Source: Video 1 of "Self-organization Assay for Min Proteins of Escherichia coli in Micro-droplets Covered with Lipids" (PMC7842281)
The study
The authors describe how to purify the E. coli division-site proteins MinD and MinE, enclose them in cell-sized water-in-oil droplets, and film and classify their behaviour. MinD binds membrane when bound to ATP; MinE stimulates its ATPase activity, which releases it.

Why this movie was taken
It is the representative example of the protocol's output. There are no living cells. The droplets are aqueous, surrounded by mineral oil and covered with E. coli polar lipids. The protocol's mixture is 1 µM His-sfGFP-MinD (green), 1 µM MinE-mCherry-His (red), 2.5 mM ATP and 100 mg/ml BSA; the caption does not restate these concentrations. Single merged two-colour panel, fluorescence microscope, about 25 °C. Droplets of different sizes share the field. The printed clock runs 00:00 to 10:00, read as min:s; 61 frames, so about 10 s apart (inferred). Scale bar 50 µm.

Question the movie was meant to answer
Where are MinD and MinE within each droplet, does their distribution change over time, and if so how, and is it alike in all droplets?

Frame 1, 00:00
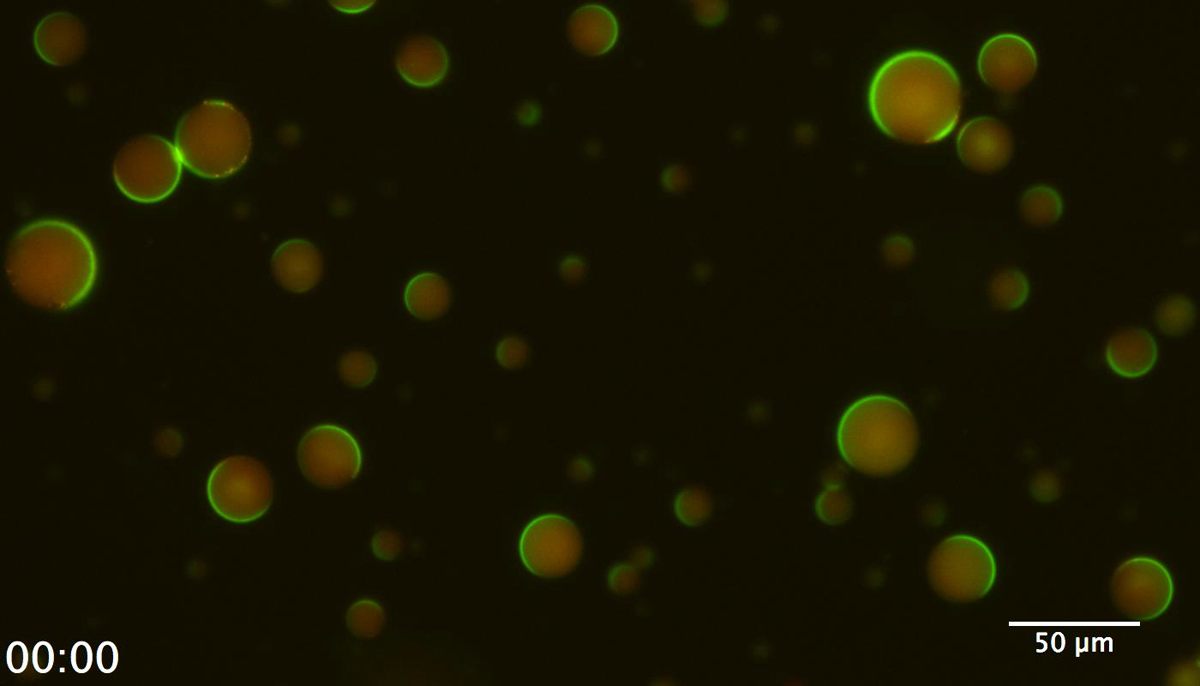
Each droplet is a closed reaction vessel: MinD, MinE and ATP in a crowded BSA solution, bounded by a lipid monolayer. ATP-bound MinD dimerizes and inserts its amphipathic helices into the membrane, where it recruits more MinD as well as MinE. MinE then triggers ATP hydrolysis, MinD falls off, and it must exchange ADP for ATP before rebinding. In *E. coli*, this cycle drives pole-to-pole oscillation that, through MinC, confines division to midcell. Here there is no MinC, no division machinery and no rod shape, so the movie tests what the two proteins and a membrane organize in crowded spheres of roughly 10 to 35 µm. The BSA matters: in earlier droplets of this lipid, MinD, MinE and ATP made no waves without a protein crowder, which keeps MinE from binding membrane on its own (PMC6667215).

The system is already polarized. In most in-focus droplets sfGFP-MinD occupies an arc of membrane and leaves the rest sparse, and the arcs face different directions in different droplets, which argues against a shared external cue. MinE-mCherry is mostly in the lumen, though a few larger droplets carry mixed-signal specks at the membrane, possibly MinD–MinE clusters. Lumen signal includes out-of-focus membrane light, so the dissolved fraction cannot be read directly. The bright contact between two touching droplets is probably their membrane signals overlapping. One frame cannot distinguish fixed caps from travelling waves or oscillations.

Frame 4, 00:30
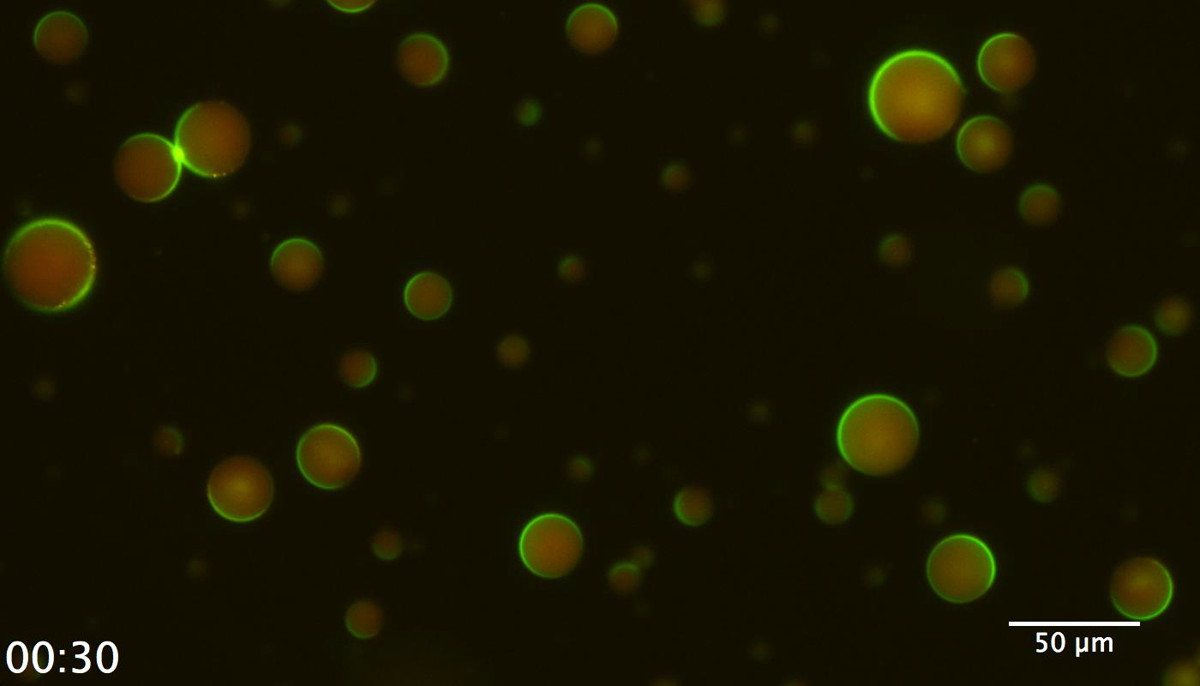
The Min proteins are cycling on and off the membrane. In several droplets the sfGFP-MinD arc advances along the rim, in some by roughly a quarter-turn in 30 s, which rules out fixed caps there. Neighbouring arcs run in opposite senses, so each droplet sets its own direction. Gain at one edge with loss at the other, and arcs that lengthen almost to a ring in some droplets, make simple rotation of the droplet unlikely. These look like travelling waves, though 30 s is too short to show a full circuit.

The mixed-signal specks suggest how the rear is cleared. In the larger touching droplet and the large one beside the pair, they appear progressively farther along the rim, near MinD's retreating edge or within its arc. MinE probably accumulates there and drives hydrolysis and release, while MinD–ATP binds ahead.

Not all MinD moves as a wave. The upper large right-hand droplet starts with two separate MinD patches; the smaller lower-right one vanishes within about 20 s while the upper-left arc opposite stays put. The lower large droplet's arc only lengthens.

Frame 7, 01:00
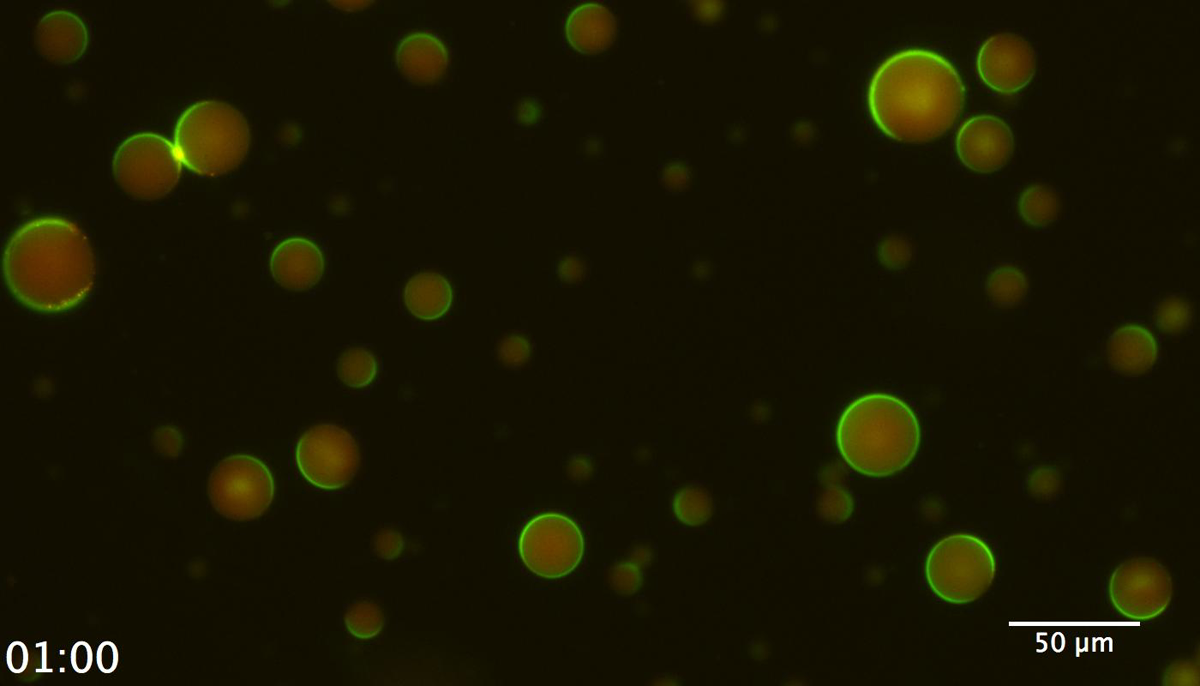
The droplets now show two ways of relocating MinD. In the bottom-right droplet the sfGFP-MinD arc slides continuously from the lower right along the bottom to the left flank, so release at the rear is matched by rebinding ahead. In the lower-left pair's left member, however, the lower-left arc fades until little rim signal remains, then a new arc grows on the opposite side within about 20 s. That resembles a pole-to-pole switch: MinD probably dissolves, regains ATP and rebinds where MinE is sparse. A wave passing out of focus could look similar, and one switch is not yet an oscillation. The droplet nearest the scale bar does something between: a second arc brightens at the lower left while the upper-right one is still strong, so old and new sites briefly coexist.

The large left droplet refines the earlier single-edge picture: a MinD-poor gap opens amid the specks and widens in both directions, leaving specks at both borders. This fits MinE-rich fronts stripping MinD as they spread, though MinE activity is inferred. The two largest right-hand droplets stay steadier: the upper one keeps its arc, while the lower one's lengthens toward a ring.

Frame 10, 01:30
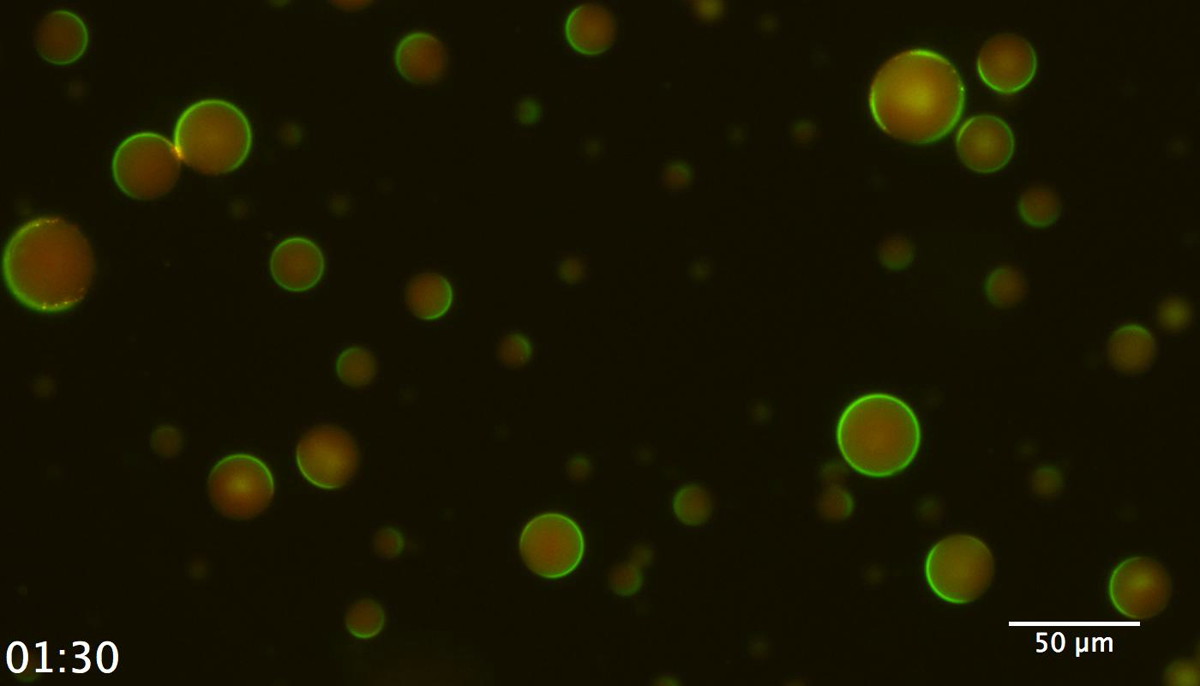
MinD is still relocating by both routes, and another droplet now shows the switch-like one. In the small droplet below and right of the large left one, the sfGFP-MinD arc on the right flank fades to a weak, nearly even rim, then MinD gathers on the left, all within 30 s. Passage through a diffuse state fits release, nucleotide exchange and rebinding away from the old site, though no switching droplet has yet switched back. The droplet nearest the scale bar finishes its handover: the old upper-right arc is gone and only the lower-left one remains.

In the larger touching droplet, MinD binding advances over the top and down the right side while the contact loses sfGFP but keeps some mCherry. The contact glow is therefore not just overlapping MinD rims: MinE probably lingers as MinD leaves. In the large left droplet, both speck-lined borders keep retreating, confining MinD to the opposite side.

The two largest right-hand droplets now diverge: the upper one loses its strong upper-left arc and gains signal along the right rim, so its arc was slow rather than fixed, while the lower one closes its ring.

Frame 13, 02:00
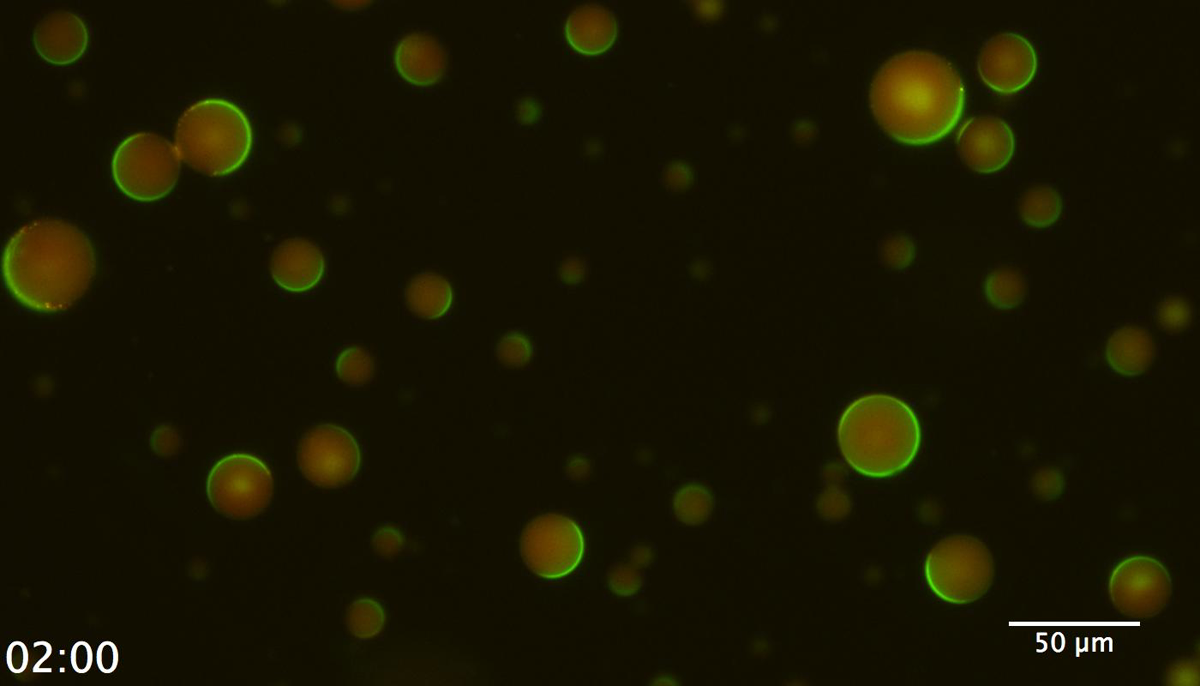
MinD is emptying from one side of several droplets and reassembling on the other, so relocation is becoming common. In the right-hand droplet of the lower-left pair, the lower-left sfGFP-MinD arc fades over about 20 s, the rim becomes nearly bare, and a weaker arc then appears at the upper right. A small droplet near the right edge similarly goes from a top arc to a bottom one. Because a dim phase separates the two arcs, MinD probably crosses through the lumen.

Other droplets polarize from a more even state: a nearly complete ring at left loses its top and thickens below, consistent with local MinE-driven release and cooperative MinD rebinding.

In the larger touching droplet, speck-lined edges retreat from the contact, and mCherry there dims too, so MinE lingers only transiently. The large left droplet keeps its crescent, but faint MinD reappears on the cleared side, perhaps early rebinding. The lower large right-hand ring holds for most of the interval, but its left and top begin to dim at 02:00.

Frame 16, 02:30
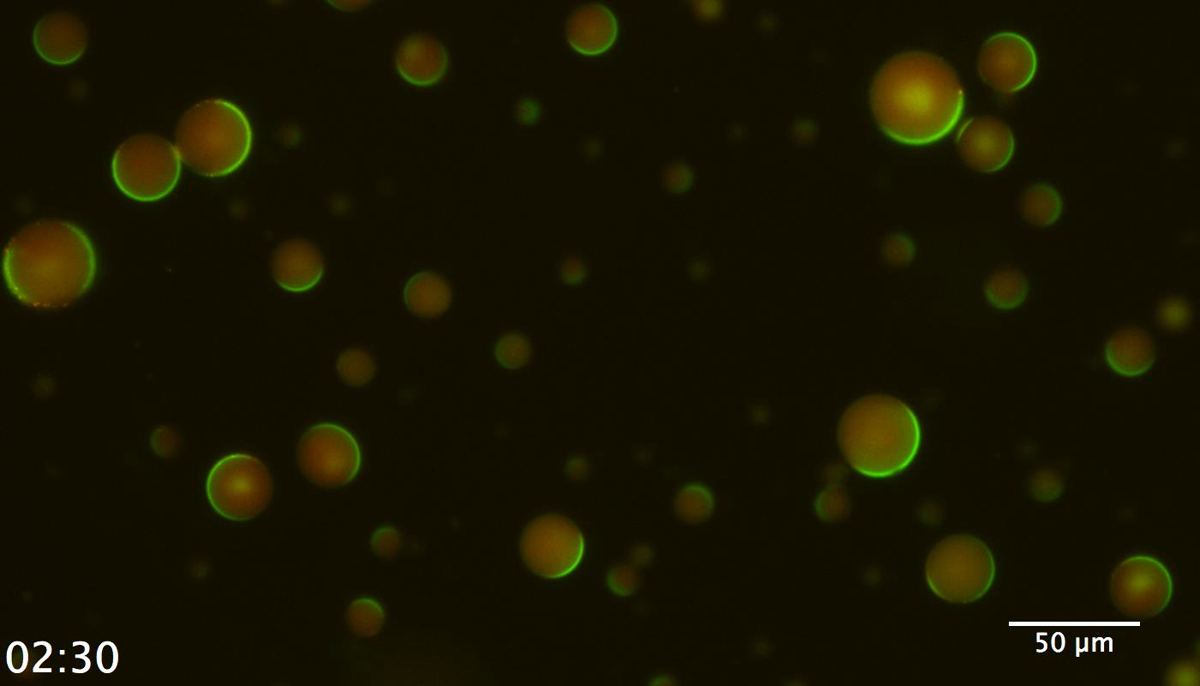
The last apparently stable droplet breaks symmetry. The lower large right-hand ring loses sfGFP-MinD from its left side within about 10–20 s, then from the top, leaving a bright crescent at the lower right. The ring was therefore a slow or transient state. MinE probably triggered local release once enough had accumulated, and the freed MinD may have reinforced the remaining patch.

MinD is also starting to return to earlier sites. In the droplet nearest the scale bar, the right flank gains MinD while the lower-left arc is still fading, so here again reassembly does not wait for complete release. That flank held MinD before, but one return is not yet a period. The small droplet that switched to its left at 01:30 now loses that arc and has an almost bare rim, as expected if it is about to switch back.

In the large left droplet, the faint signal on the cleared side becomes a strong arc opposite the old crescent, supporting rebinding from the lumen.

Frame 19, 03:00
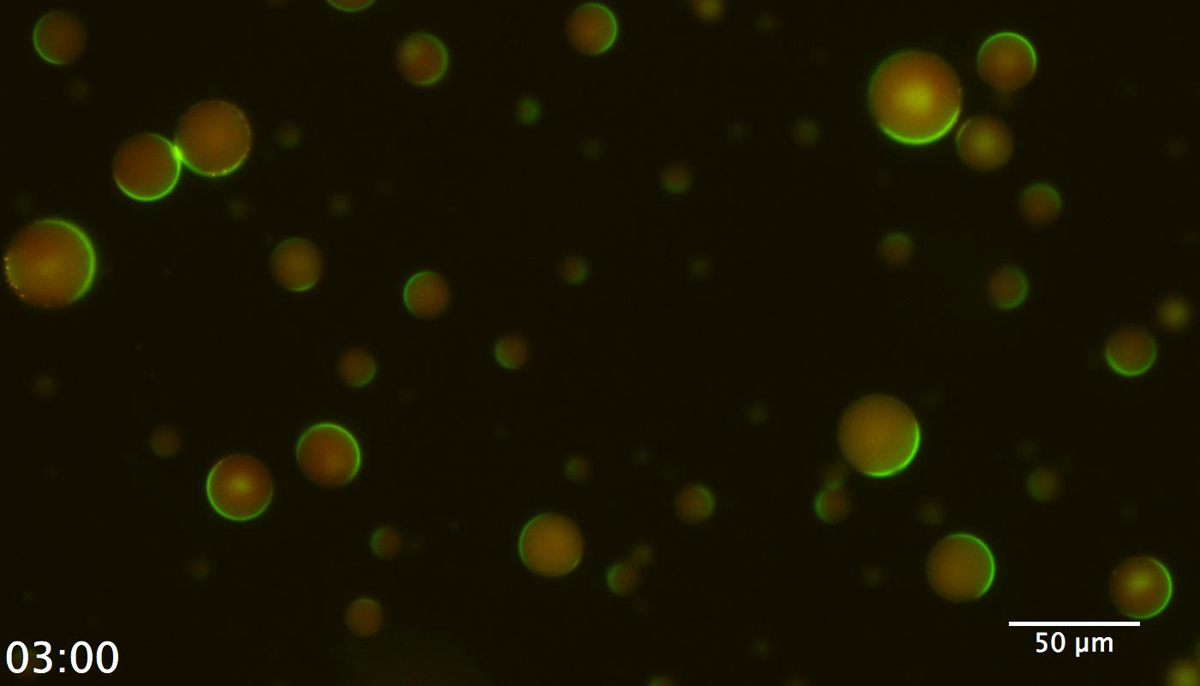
The oscillation now closes its first visible cycle. The small droplet with the almost bare rim rebuilds its sfGFP-MinD arc on the right flank, where one first formed just after 00:00 and which it left at 01:30. Its period is therefore close to three minutes. The droplet nearest the scale bar also restores its strong right-flank arc as the lower-left one disappears; that flank was already occupied at 00:00, so its cycle is at least three minutes. Such returns are expected if MinD is released, recharged with ATP and reused rather than consumed.

The larger touching droplet releases MinD differently from the earlier edge-stripping picture: its right-hand arc breaks into mixed-signal specks along much of its length within 20 s. MinE has probably been recruited throughout that arc, leaving short-lived MinD–MinE clusters. Meanwhile MinD returns strongly at the contact, although both droplets' rims contribute there. The large left droplet likewise reduces its old crescent to specks while its opposite arc strengthens.

The lower large right-hand droplet keeps its crescent, so relocation there remains slower.

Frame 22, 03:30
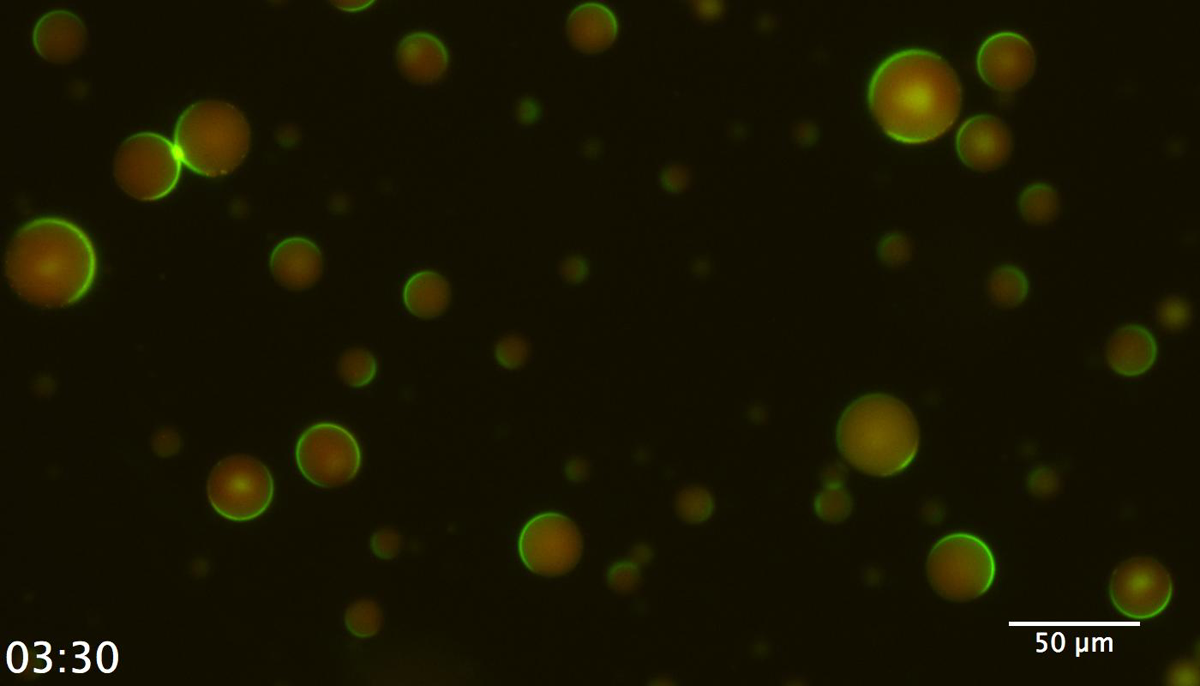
MinD is completing the transfer in the larger droplets, so switching is not confined to small ones. In the large left droplet, the specks left from the old crescent thin out and vanish within about 20–30 s, while the opposite sfGFP-MinD arc lengthens over the top. The specks were therefore short-lived leftovers of release, probably MinD–MinE clusters; their loss should return MinD to the lumen to feed the new arc. The larger touching droplet runs the same sequence more slowly, keeping a few specks below while MinD spreads outward from the contact.

The lower large right-hand droplet finally gives up its crescent, which shrinks to a lower-right remnant as faint MinD appears around the rest of the rim. The upper one regains an upper-left arc, about two minutes after losing it, as its bottom arc shrinks.

Both modes persist: the small droplet between the large left one and midfield swaps bottom for top within 30 s, whereas the lower-left pair's left member slides its arc from the left flank along the bottom.

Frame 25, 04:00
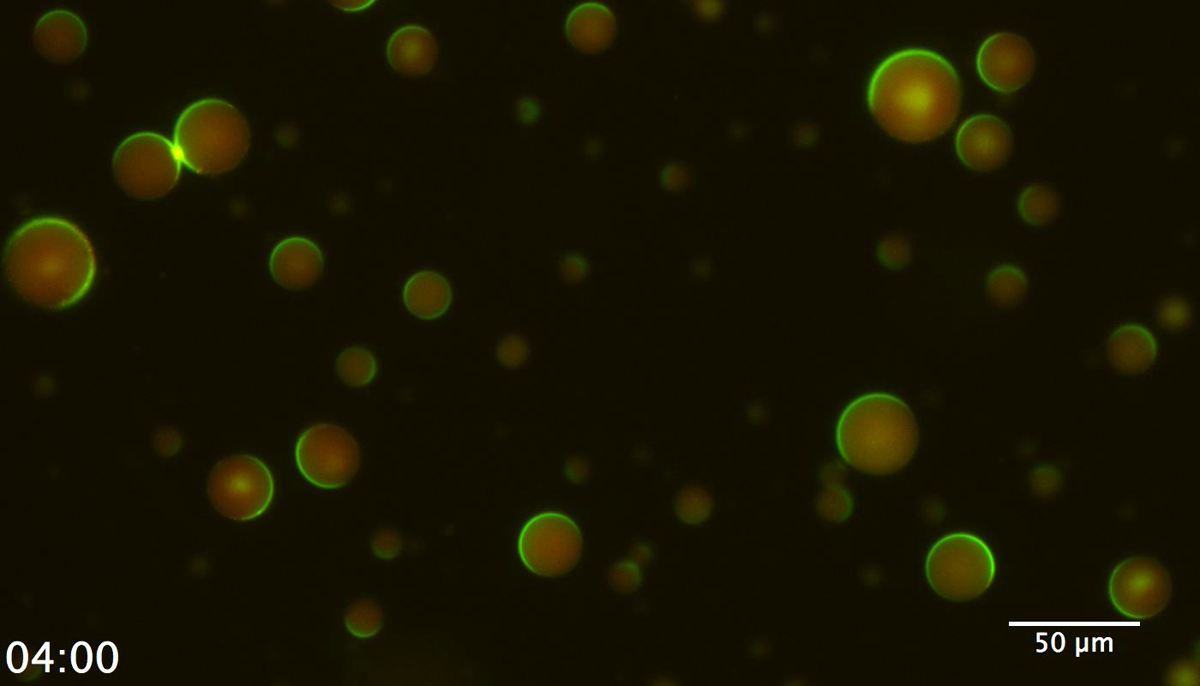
The lower large right-hand droplet completes its first visible switch. Its lower-right MinD remnant is gone within 10 s while a faint arc forms at the upper left, which strengthens over the next 20 s to span the top and left flank. Earlier notes called this droplet slow, but only its dwell was long, since the transfer itself is quick. MinE probably took time to build up enough to trigger release; the recharged MinD–ATP then bound cooperatively on the opposite, MinE-poor membrane. The small droplet just below also switches, from left to right through an even, dim rim.

The upper large droplet finishes its transfer too, losing the last bottom MinD as its upper-left arc strengthens. In the larger touching droplet, the arc grows from the contact over the top.

Travelling arcs continue: the lower-left pair's left member carries MinD from the bottom to the right flank, while the bottom-right droplet's arc moves the opposite way, onto its left flank. A top droplet shifts bodily, so its changed arc may partly reflect rotation.

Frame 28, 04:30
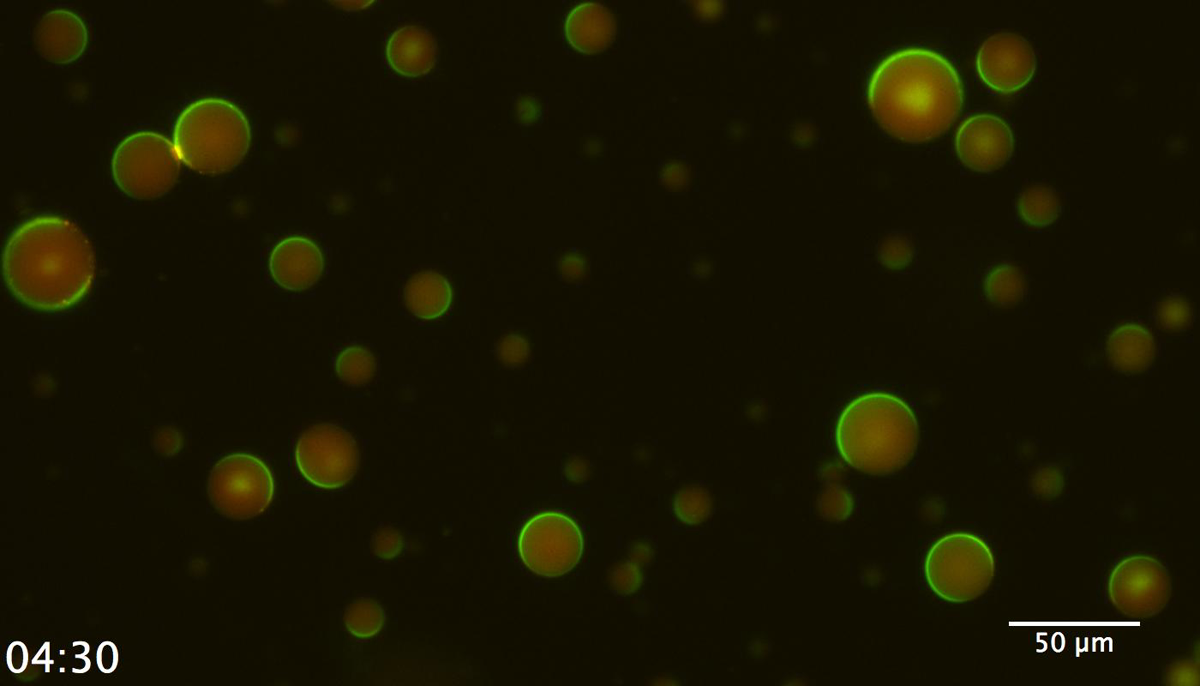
The larger droplets are now repeating their own pattern, so their MinD relocation is cyclic too. In the large left droplet, mixed-signal specks appear in the right-hand arc within 10 s. A MinD-poor gap then opens there and spreads, with specks at both borders, while the left and lower rim gains sfGFP-MinD. This replays the clearing at 01:00 after about three and a half minutes, probably because MinE has again built up on an ageing MinD patch. In the larger touching droplet, MinD again extends over the top and down the right side as the contact loses sfGFP but keeps mCherry, as at 01:30, a little over three minutes earlier.

The lower-left pair's left member now carries its arc from the right flank toward the top. With its earlier left and bottom positions, that is about three-quarters of a circuit in one direction, good evidence for a circling wave. This droplet switched sides through a bare rim around 00:45, so it has changed from switching to circling. Two small droplets beside the large left one still switch sides through a nearly even rim.

